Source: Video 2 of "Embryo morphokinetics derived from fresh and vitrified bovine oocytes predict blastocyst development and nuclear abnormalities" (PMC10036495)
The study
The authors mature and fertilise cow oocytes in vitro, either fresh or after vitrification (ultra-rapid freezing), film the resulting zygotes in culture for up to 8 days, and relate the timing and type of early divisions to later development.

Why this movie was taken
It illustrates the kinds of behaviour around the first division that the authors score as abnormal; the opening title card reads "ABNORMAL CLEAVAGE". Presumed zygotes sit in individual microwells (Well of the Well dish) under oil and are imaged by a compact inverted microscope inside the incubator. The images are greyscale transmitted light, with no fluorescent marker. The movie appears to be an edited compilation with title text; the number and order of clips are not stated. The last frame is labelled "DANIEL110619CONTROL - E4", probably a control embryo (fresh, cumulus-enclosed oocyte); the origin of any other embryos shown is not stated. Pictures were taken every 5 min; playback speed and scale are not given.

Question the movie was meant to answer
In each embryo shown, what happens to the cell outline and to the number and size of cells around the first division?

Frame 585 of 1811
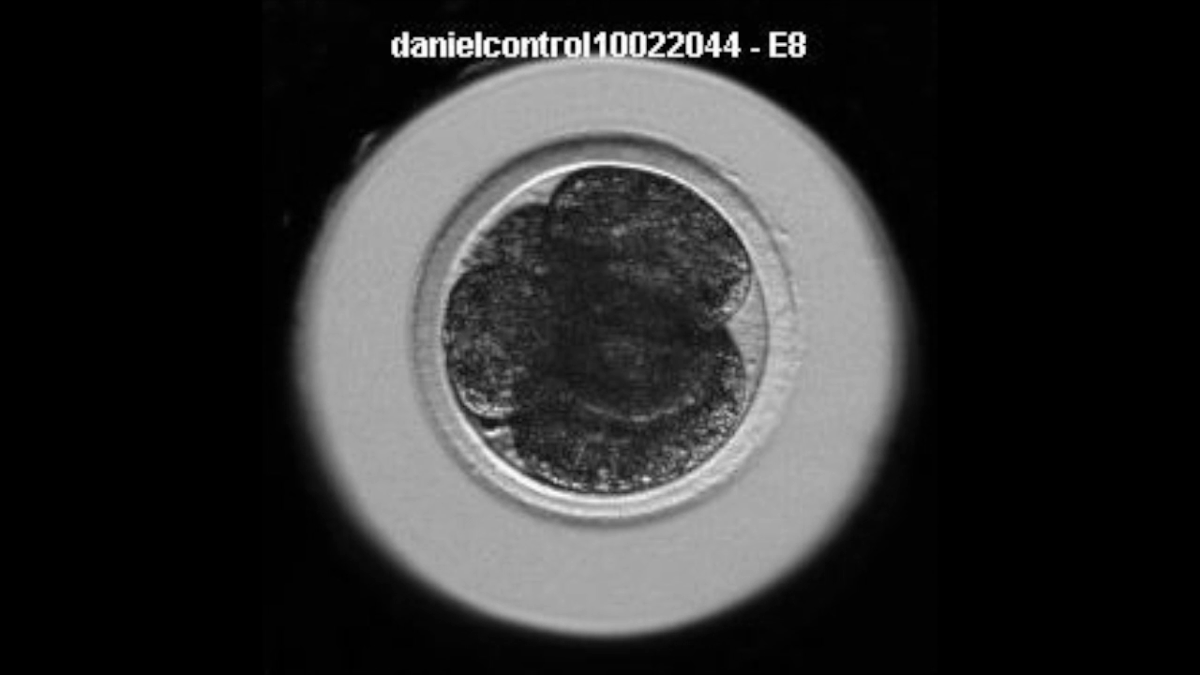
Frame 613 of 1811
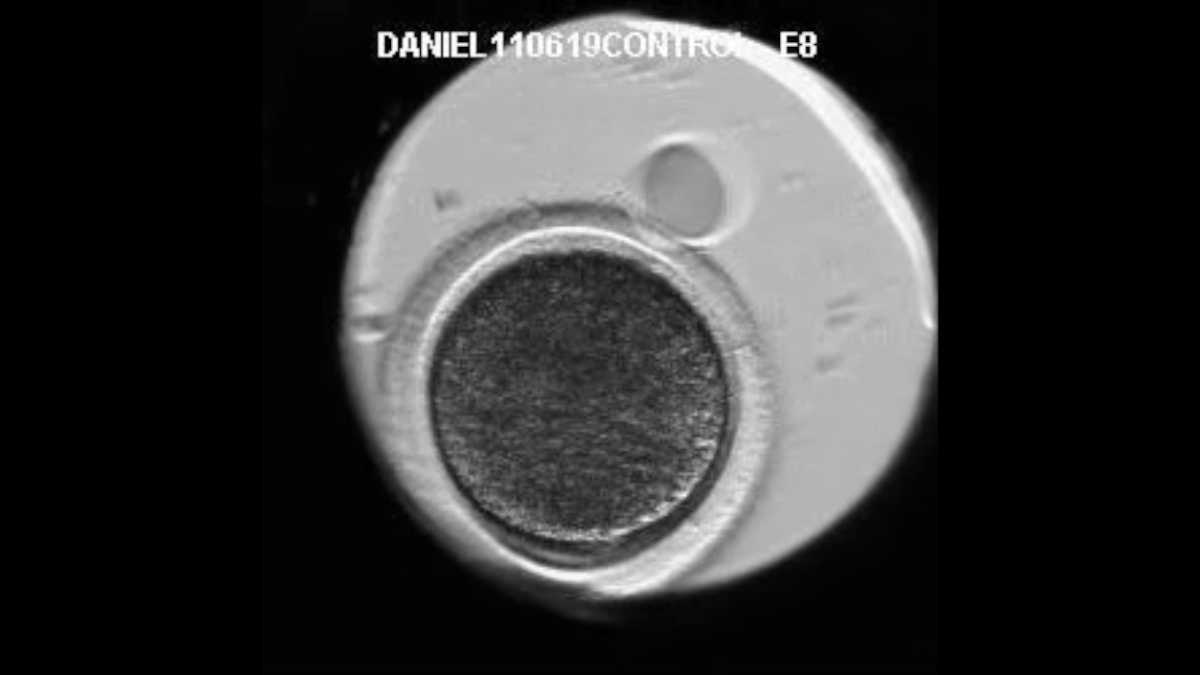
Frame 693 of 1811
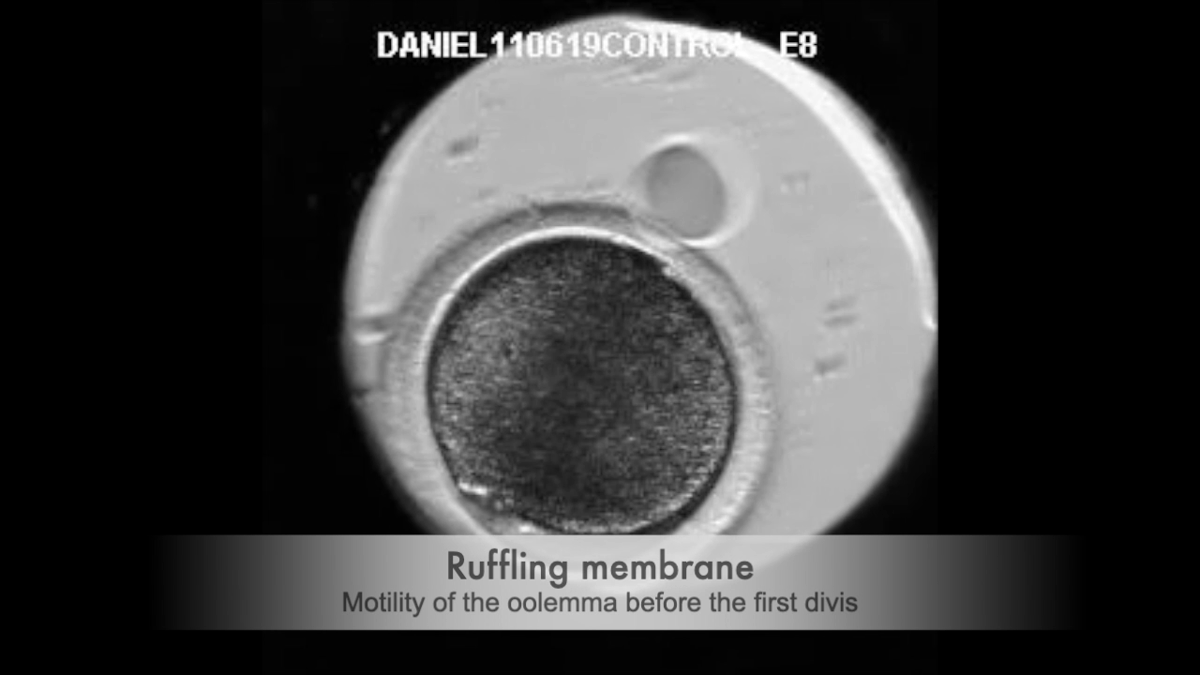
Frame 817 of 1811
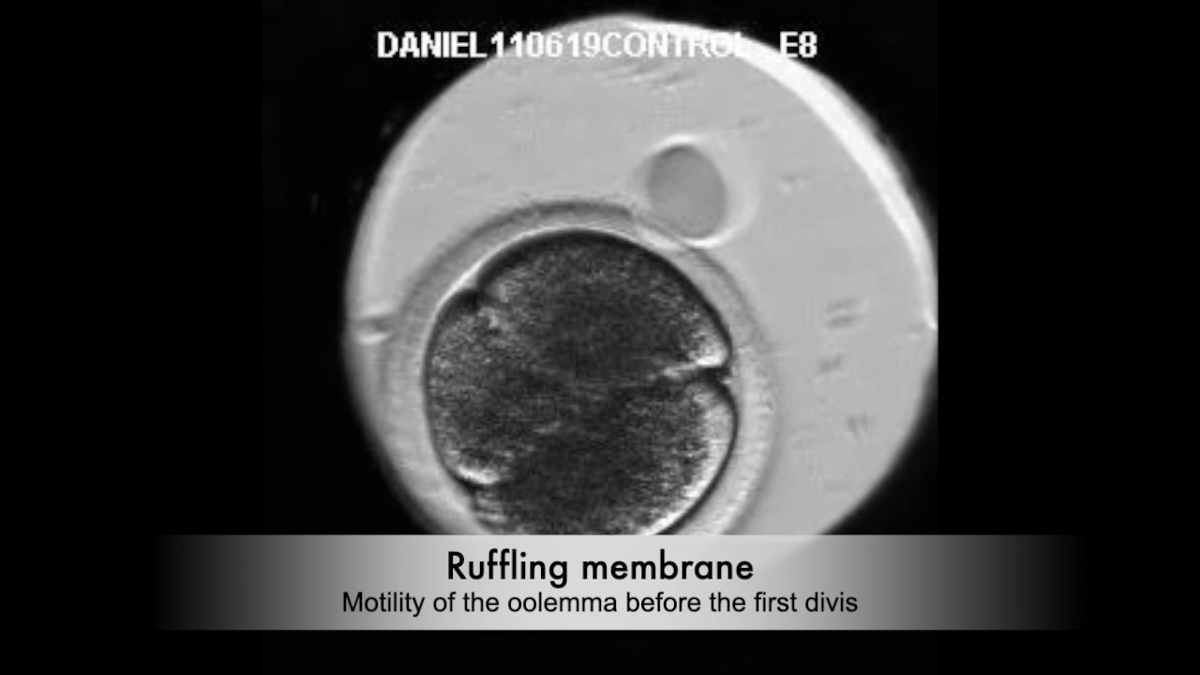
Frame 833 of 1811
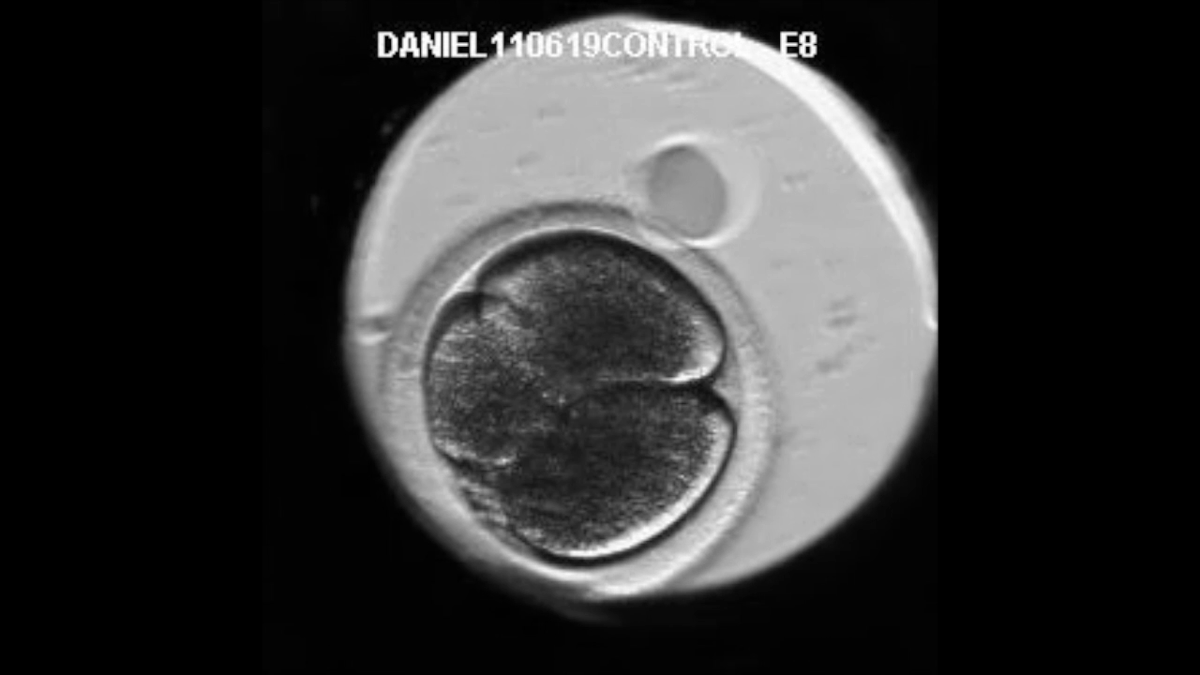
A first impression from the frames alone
An early ruffling site coincides with a later cleavage cleft. Seen: bright irregularities appear on the lower flank at 693, remain there at 720, and are among the few still present at 769 when most of the rim is smooth. At 817 to 833 one of the three clefts, with small folds beside it, opens at almost the same place. The earlier frames 613 and 670 are smooth there. Inference: ruffling may be partly localised, leaving a cortical weak point, a RhoA-active patch or trapped fragments that biases an extra furrow. Chance is possible because ruffles covered much of the rim.

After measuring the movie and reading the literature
Ruffled patch and later cleft share a spot
In one cow zygote, a rim patch that wrinkled early and stayed uneven later became one of three clefts, but the other two clefts opened where the rim had been calm, so the match may be chance and its cause is untested.

First, what could not be tested or failed. Whether a ruffled spot predicts a cleft needs many embryos; I had two that ruffle. In the main one, 1 of 3 clefts fits and 2 of 3 do not. In the other, from Video 1, there is no clear match, with coarse sampling. No cortical protein is labelled, so mechanism is untested.

The coincidence itself is real. In clip 110619-E8 the lower-left rim (about 210-225 degrees) is smooth to frame 685 and disturbed at 689-693. Ruffling then covers nearly all visible rim. At 769-793 this flank stays the roughest visible region in most frames, with a fold and material beside it. The third cleft opens there at 805-817. The clip has no cut and little measured rotation, although that measure is weak during ruffling.

The other two clefts opened first, at 797, where early roughness was at the 24th and 36th percentile. Turning the three cleft angles around the rim gives p=0.33 for their mean and 0.15 for the best one. Residual roughness gave 0.064 and 0.025, but these become 0.17 and 0.15 when only pixels inside the cell are used.

A perivitelline gap already lay beside the lower-left rim before ruffling. By sector, gap width correlates with early roughness: 0.71, and 0.68 with cell-only pixels, so shared pixels are not the whole cause; permutation p is 0.06 both times. Several results count against this reading. The upper-right gap was also wide, yet cell-only roughness there was low early. Residual roughness follows the gap weakly. The gap itself matches only 1 of 3 clefts, no better than ruffling. The gap may therefore help set where ruffles appear, but does not explain the cleft.

Fragments or a polar body in the gap could also mark the spot. In primates polar bodies are swept into the furrow (PMC6814755), the nearest paper opened. None could be identified here before ruffling. A lasting cortical patch remains possible.

The paper scores ruffling as present or absent and draws it around the whole rim; the passages, Figs 3-5 and both supplements give no ruffle site or furrow angle. Searches found no report linking the two. What is left as new is one cleft in one embryo: a modest lead, most likely chance alignment at a site partly set by the gap.

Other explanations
1. Lasting cortical patch (weak or RhoA-active) biases the third furrow, about 15%. Needed tests, actin/RhoA label and many embryos, cannot be run. For: same angle in the lab frame, little measured rotation, cell-only roughness at the 96th percentile early and residually, fold still there at 793. Against: 2 of 3 clefts ignore ruffling, no triplet p below 0.15 for early ruffling, partial smoothing at 797-801, 0 of 1 clear repeat.
2. Polar body or fragments in the gap mark the site or are swept into the furrow, about 20%. For: refractile material at 693, 769-793 and stacked bodies at 837-881; primate polar bodies are swept into the furrow (PMC6814755). Against: no polar body identified before 689; the bottom is partly hidden; early roughness persists in the cell-only band, so it is not all loose material.
3. Artefact of banner, focus or splice, about 5%. Against: no cut between 617 and 1149; the cleft is seen above the banner.
Remaining 5%: none of these.

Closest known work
Nearest opened: PMC6814755 (passages). Primate zygotes: the furrow starts at the cortex near the former male pronucleus and membrane flow carries polar bodies into it. Same: a rim feature ends in the cleft. Left as new: a ruffled patch, rather than a polar body, at a third cleft of a multipolar division, in one embryo.
PMC9528162 (passages): bovine multipolar division; embryos with membrane ruffling were excluded.
PMC5484709 (passages): human haploid parthenotes; RhoA concentrates at the midzone cortex in cleaving controls. Mechanism only.
PMC10488943 (opened): no match for furrow, ruffl, chaotic or oolemma.
PMC8982894 (abstract only): mouse cortical waves, detectable in most embryos only after second cleavage.

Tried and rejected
Link of all three clefts to early ruffling: not supported (p=0.33; 0.29 cell-only). Residual roughness as a predictor: best-cleft p=0.025 became 0.15 cell-only. Gap as a predictor of clefts: not supported, against my own reading. My earlier claim that the upper right was an equal second ruffling site: weakened, since its cell-only roughness is low. Shared pixels as the sole source of the gap-ruffle correlation: rejected (0.68 cell-only). Splice: none between 617 and 1149. Large in-plane rotation: not seen. Repeat in Video 1's ruffling embryo: not clear. Three other embryos, no ruffling match expected: clip 1 cleaves into several cells from a smooth rim, E4's first notch is away from debris, Video 1's smooth multipolar embryo is first notched opposite its perivitelline body.

